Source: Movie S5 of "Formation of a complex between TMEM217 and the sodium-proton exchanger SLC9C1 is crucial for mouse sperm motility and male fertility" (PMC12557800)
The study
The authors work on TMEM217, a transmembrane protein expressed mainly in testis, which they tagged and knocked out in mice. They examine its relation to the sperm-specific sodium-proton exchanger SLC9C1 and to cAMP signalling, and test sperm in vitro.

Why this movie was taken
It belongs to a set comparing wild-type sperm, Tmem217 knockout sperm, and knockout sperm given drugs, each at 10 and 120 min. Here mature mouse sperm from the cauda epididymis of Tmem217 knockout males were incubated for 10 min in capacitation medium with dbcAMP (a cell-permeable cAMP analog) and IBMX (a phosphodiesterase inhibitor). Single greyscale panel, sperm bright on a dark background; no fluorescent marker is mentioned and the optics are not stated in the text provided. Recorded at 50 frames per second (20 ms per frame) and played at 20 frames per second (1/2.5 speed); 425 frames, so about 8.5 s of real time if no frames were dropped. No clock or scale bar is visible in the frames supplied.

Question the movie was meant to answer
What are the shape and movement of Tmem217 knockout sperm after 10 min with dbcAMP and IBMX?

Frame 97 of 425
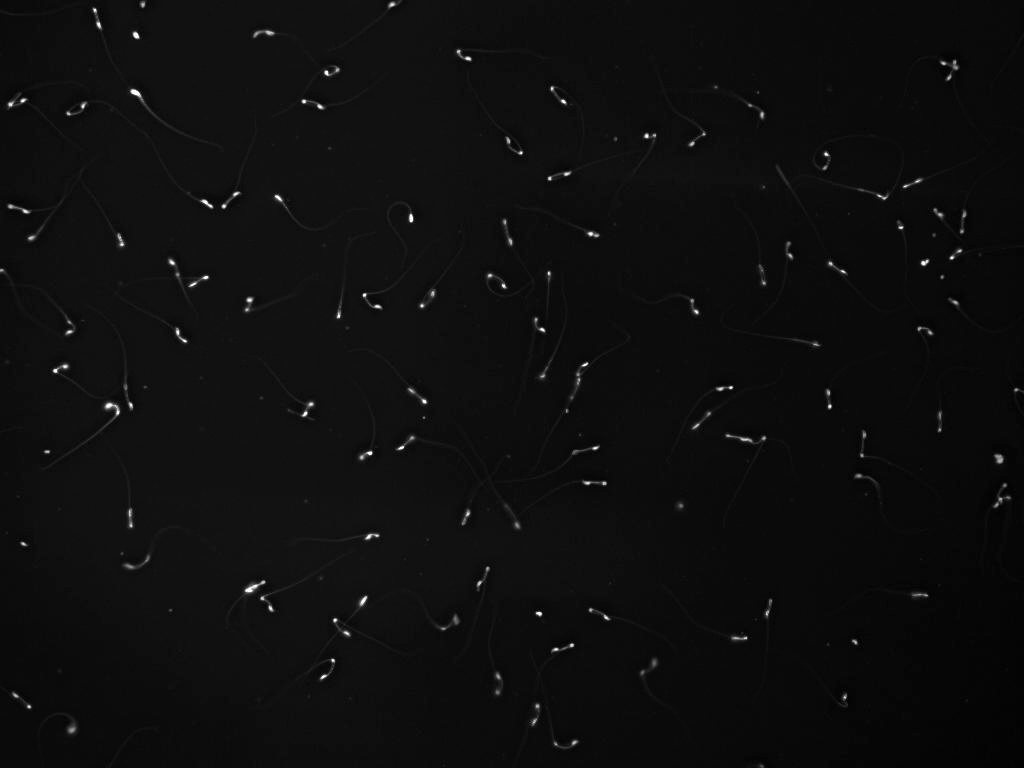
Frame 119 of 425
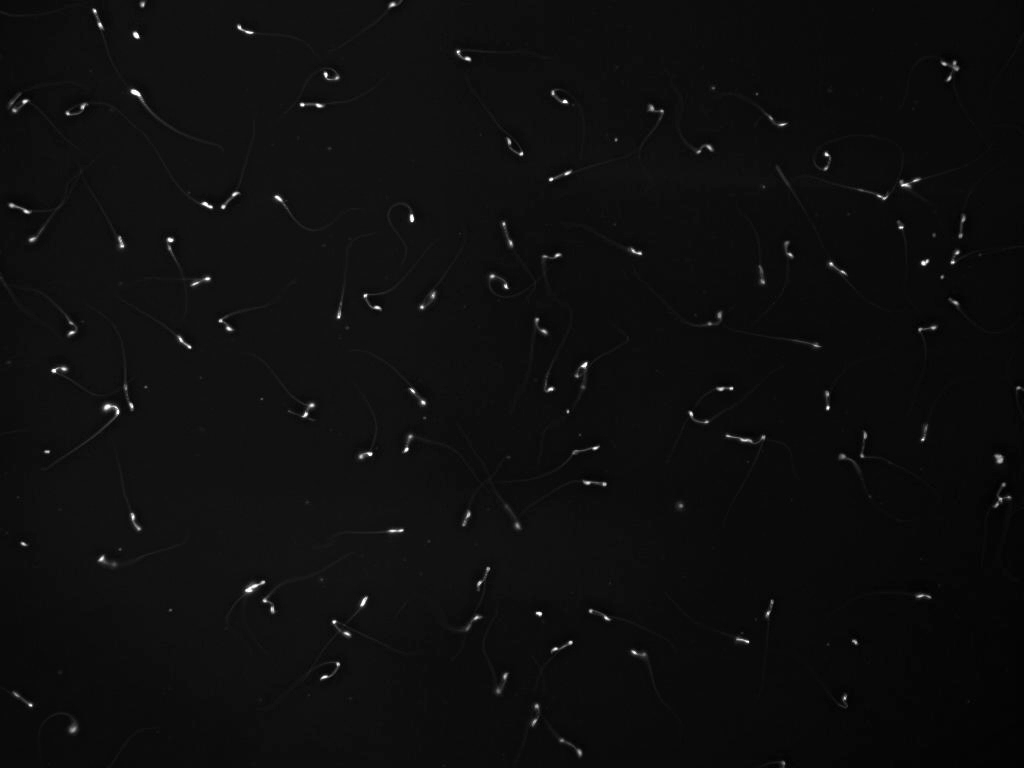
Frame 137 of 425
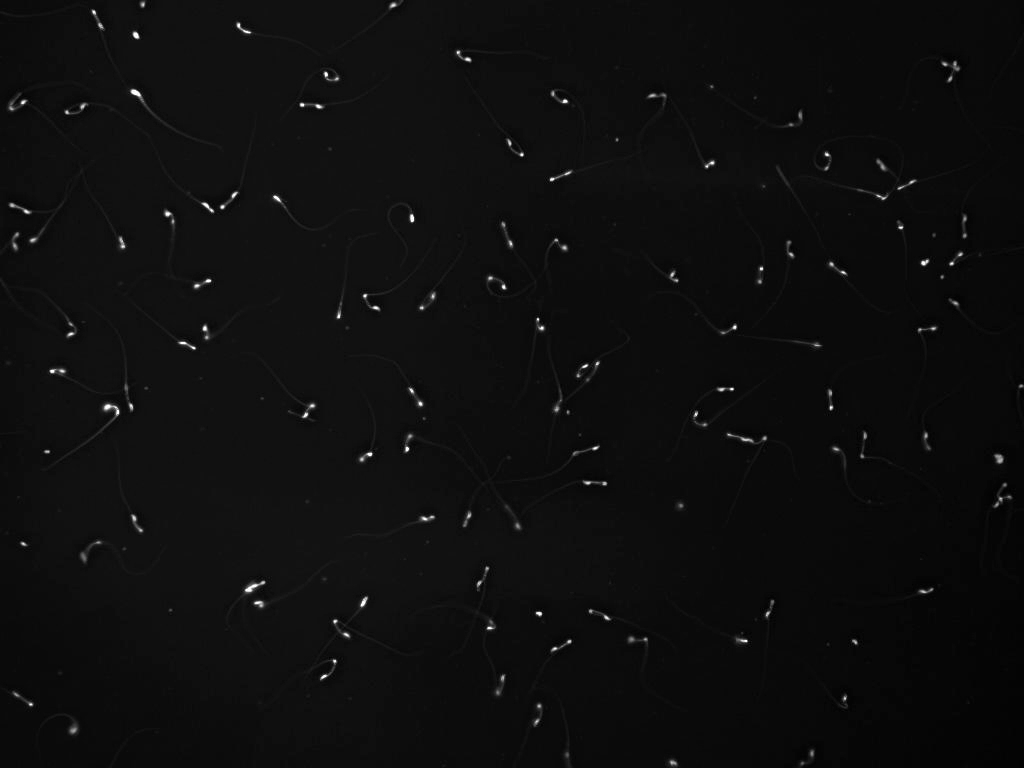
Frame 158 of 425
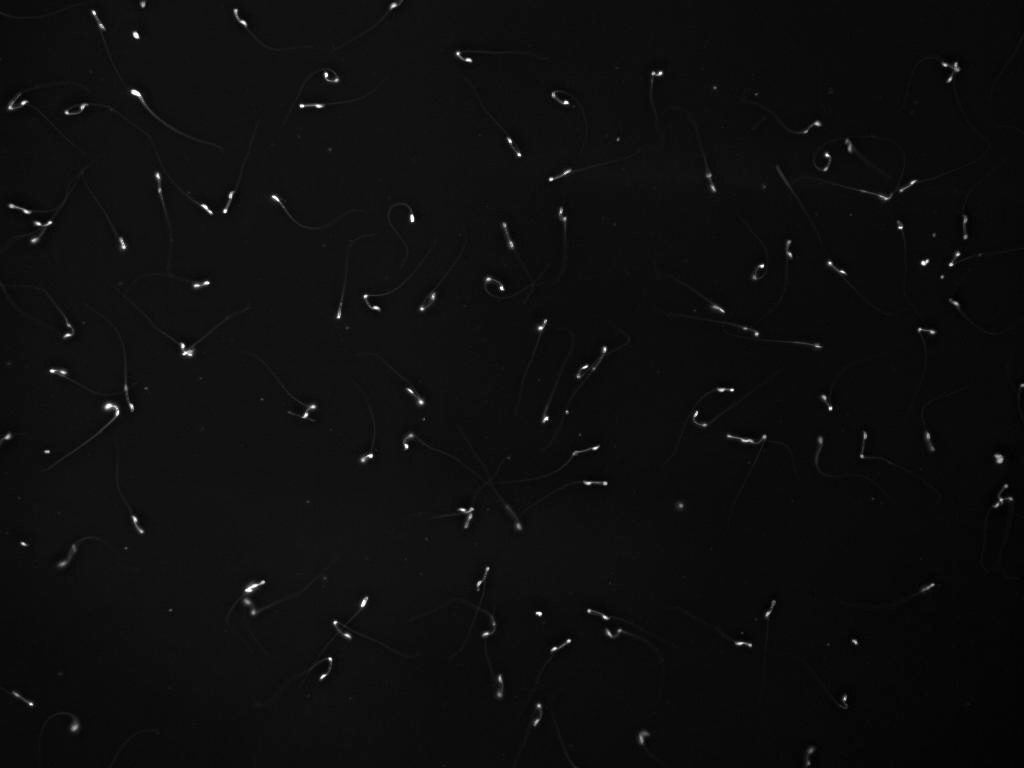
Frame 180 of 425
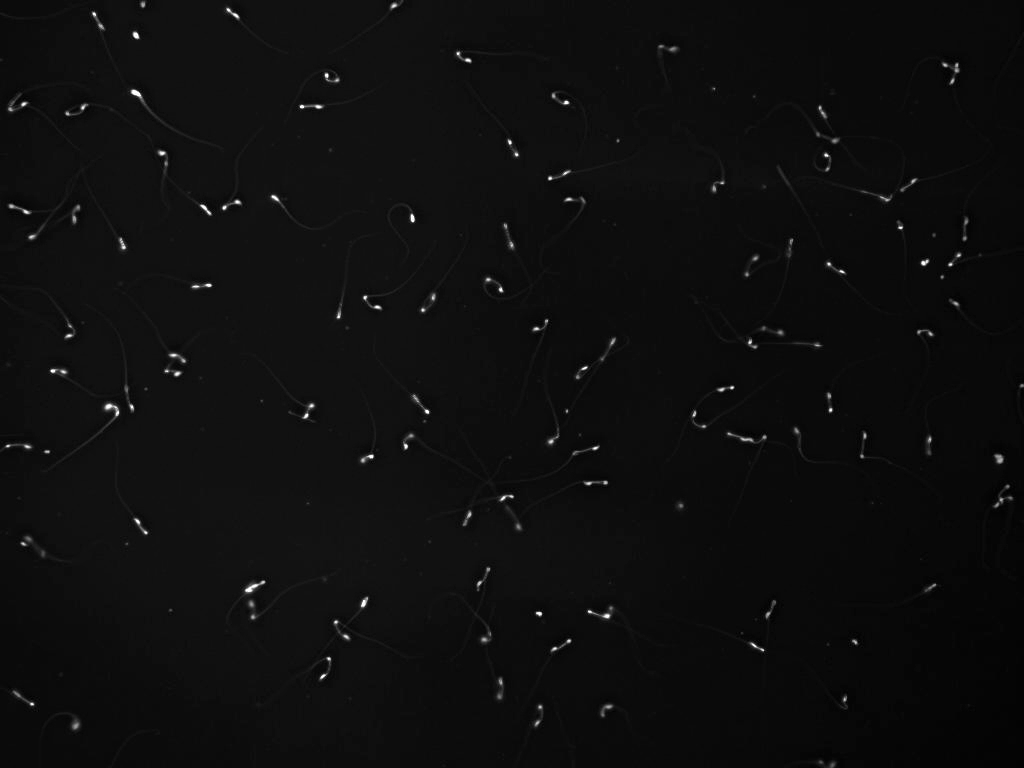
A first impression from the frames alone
A nearly parked knockout sperm abruptly launches into steady swimming. Seen: from about frame 97 to 364 (~5 s) the fold apex stays almost in place. The front segment lies on one side of the tail (97-146), then the other (158-206), then looks compact (219-255), then changes sides again (267-303, 328-352, 364, 376), with holds that shorten from about 1 s to about 0.25 s. Between 364 and 375 the cell moves off fold-first, keeps advancing to 425, and leaves its old site empty. Inference: this could be one cell crossing from idling to full motor output while the drugs act (dbcAMP entry, PKA threshold), with faster side switching before departure. Release from the glass by a slowly rolling cell is the main alternative. A step-like switch within one cell would suggest that the population's later gain of motility comes from cells switching on individually, not from all cells speeding up together.

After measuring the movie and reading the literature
A parked mutant sperm suddenly starts beating
In one film of drug-treated Tmem217 knockout sperm, one folded cell bent slowly in place for several seconds and then within a few frames began beating at about 3-4 strokes per second and swam off, while one other cell stopped swimming as suddenly; what caused either change was not tested.

The causal part is untested: these films carry no cAMP, PKA or calcium reporter, there is one film per condition, and none starts at drug addition. What follows is what one cell did, with a few others for context.

Sperm lacking TMEM217 lose SLC9C1 and sAC, are short of cAMP and hardly swim; after 10 min with dbcAMP and IBMX the paper reports limited recovery (Fig. 6C).

The flagged observation holds in 1 cell. It is the same cell through the critical frames, untouched by neighbours from 335 to 374. Over the preceding measured 4 s its folded front bends slowly, with 94% of lateral head power below 1 Hz. At about frame 358 its frame-difference energy doubles, waves appear in the principal piece, the head swings at about 3.8 Hz and the cell advances fold-first until the film ends. The reader's gradual shortening of holds is not there. Frames 1-140 were not measured, so this may not be its first bout of beating.

Release from glass alone fits poorly, because tethered mouse sperm kept their beat rate on release and this one's rose several-fold. A stuck tail holding the beat back until it tore free remains possible.

A one-way switch-on is also possible, but the same film contains 1 swimmer that stops abruptly and stays J-shaped for the last 1.3 s, with slight residual motion, and 1 coiled cell that springs open, moves about 60 px and parks again. I therefore favour intermittent beating, at about even odds. No one cell was seen to start and then stop a sustained beat.

No start was verified in 0 of 4 other films. The drug-free knockout films gave no scan candidates, but they hold about the same parked observation time as this film, the scan could miss slow starts, and 1 sustained start against 0 proves nothing about the drug. The film of knockout sperm at 120 min with drugs also gave none after review; two wild-type candidates were not reviewed.

The paper plots percentages and means (Figs 3, 6) and I found no single-cell starts in the text or supplement passages. The nearest known result is light-made cAMP starting the beat in Slc9c1-null sperm; arrest with brief bursts is known in human sperm. What is left as new is small: an abrupt, spontaneous onset caught in one cell during analogue rescue of this knockout, and an abrupt stop in another.

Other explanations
1. One-way switch-on as the drug acts (reader's idea), about 0.25. For: sharp onset; Fig. 6C rises from 10 to 120 min. Against: 1 swimmer stops and 1 starter re-parks in the same field, though adhesion or Ca arrest could explain those. First activation not shown, since frames 1-140 were not measured.
2. Release from glass, about 0.2. Against: in tethered mouse sperm the beat rate did not change on release (PMC4354980), whereas here it rises several-fold. For: tail waves and displacement begin within about 10 frames of each other, so a stuck principal piece that suppressed the beat until it tore free is not excluded. No adhesion test is possible.
3. Trigger by a passing cell, about 0.04: none touching in 335-374; fluid disturbance not measured.
4. Replacement, splice, focus or global jolt, about 0.01. The start and the k145 stop both fall near frame 358, but whole-field frame difference shows no jump there.

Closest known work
Nearest, PMC4298566 (opened): Slc9a10(Slc9c1)-null/bPAC mouse sperm, immotile in darkness, beat and swim after a light pulse that makes cAMP (Video 5). Same: cAMP-dependent beat onset in single cells of the functionally related knockout. Differs: imposed pulse.
PMC6736438 (opened): single human sperm switch behaviour about 6.4 times/min; type 4 is an arrested J or coil with 100-500 ms bursts. Same: arrest and burst, like k132 and k145. Differs: human, no cAMP rescue.
PMC4354980 (opened): transiently tethered mouse sperm detach with unchanged beat rate. Differs: beat rate changes here.
PMC11855772 (opened): sAC-null sperm twitch in place; cAMP analogue plus IBMX rescues, reported as populations.
Left as new: one measured spontaneous beat onset, and one abrupt stop in another cell, under steady dbcAMP+IBMX in Tmem217-null sperm. Searches 16, 17, 23, 24, 27, 28, 33 found no report of this.

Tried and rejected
First tracking run gave no output, redone at half resolution. First head-angle tracker split head and fold, replaced. Activity-step scan: 89/126 S5 sites above 2-fold, 6/75 S3, 7/60 S4; S5 is inflated by swimmers, so it is not a start count. The drug-free sites are not all zero: one S3 site reviewed was a passing cell, the others reviewed showed at most twitching or small movement; S4 sites were not reviewed. Of 11 S5 scan candidates, 7 rejected as tracker hand-overs to passing cells; k132, k90, k104 kept as weaker movements, k88 as the flagged cell. "Progressively faster switching" rejected.

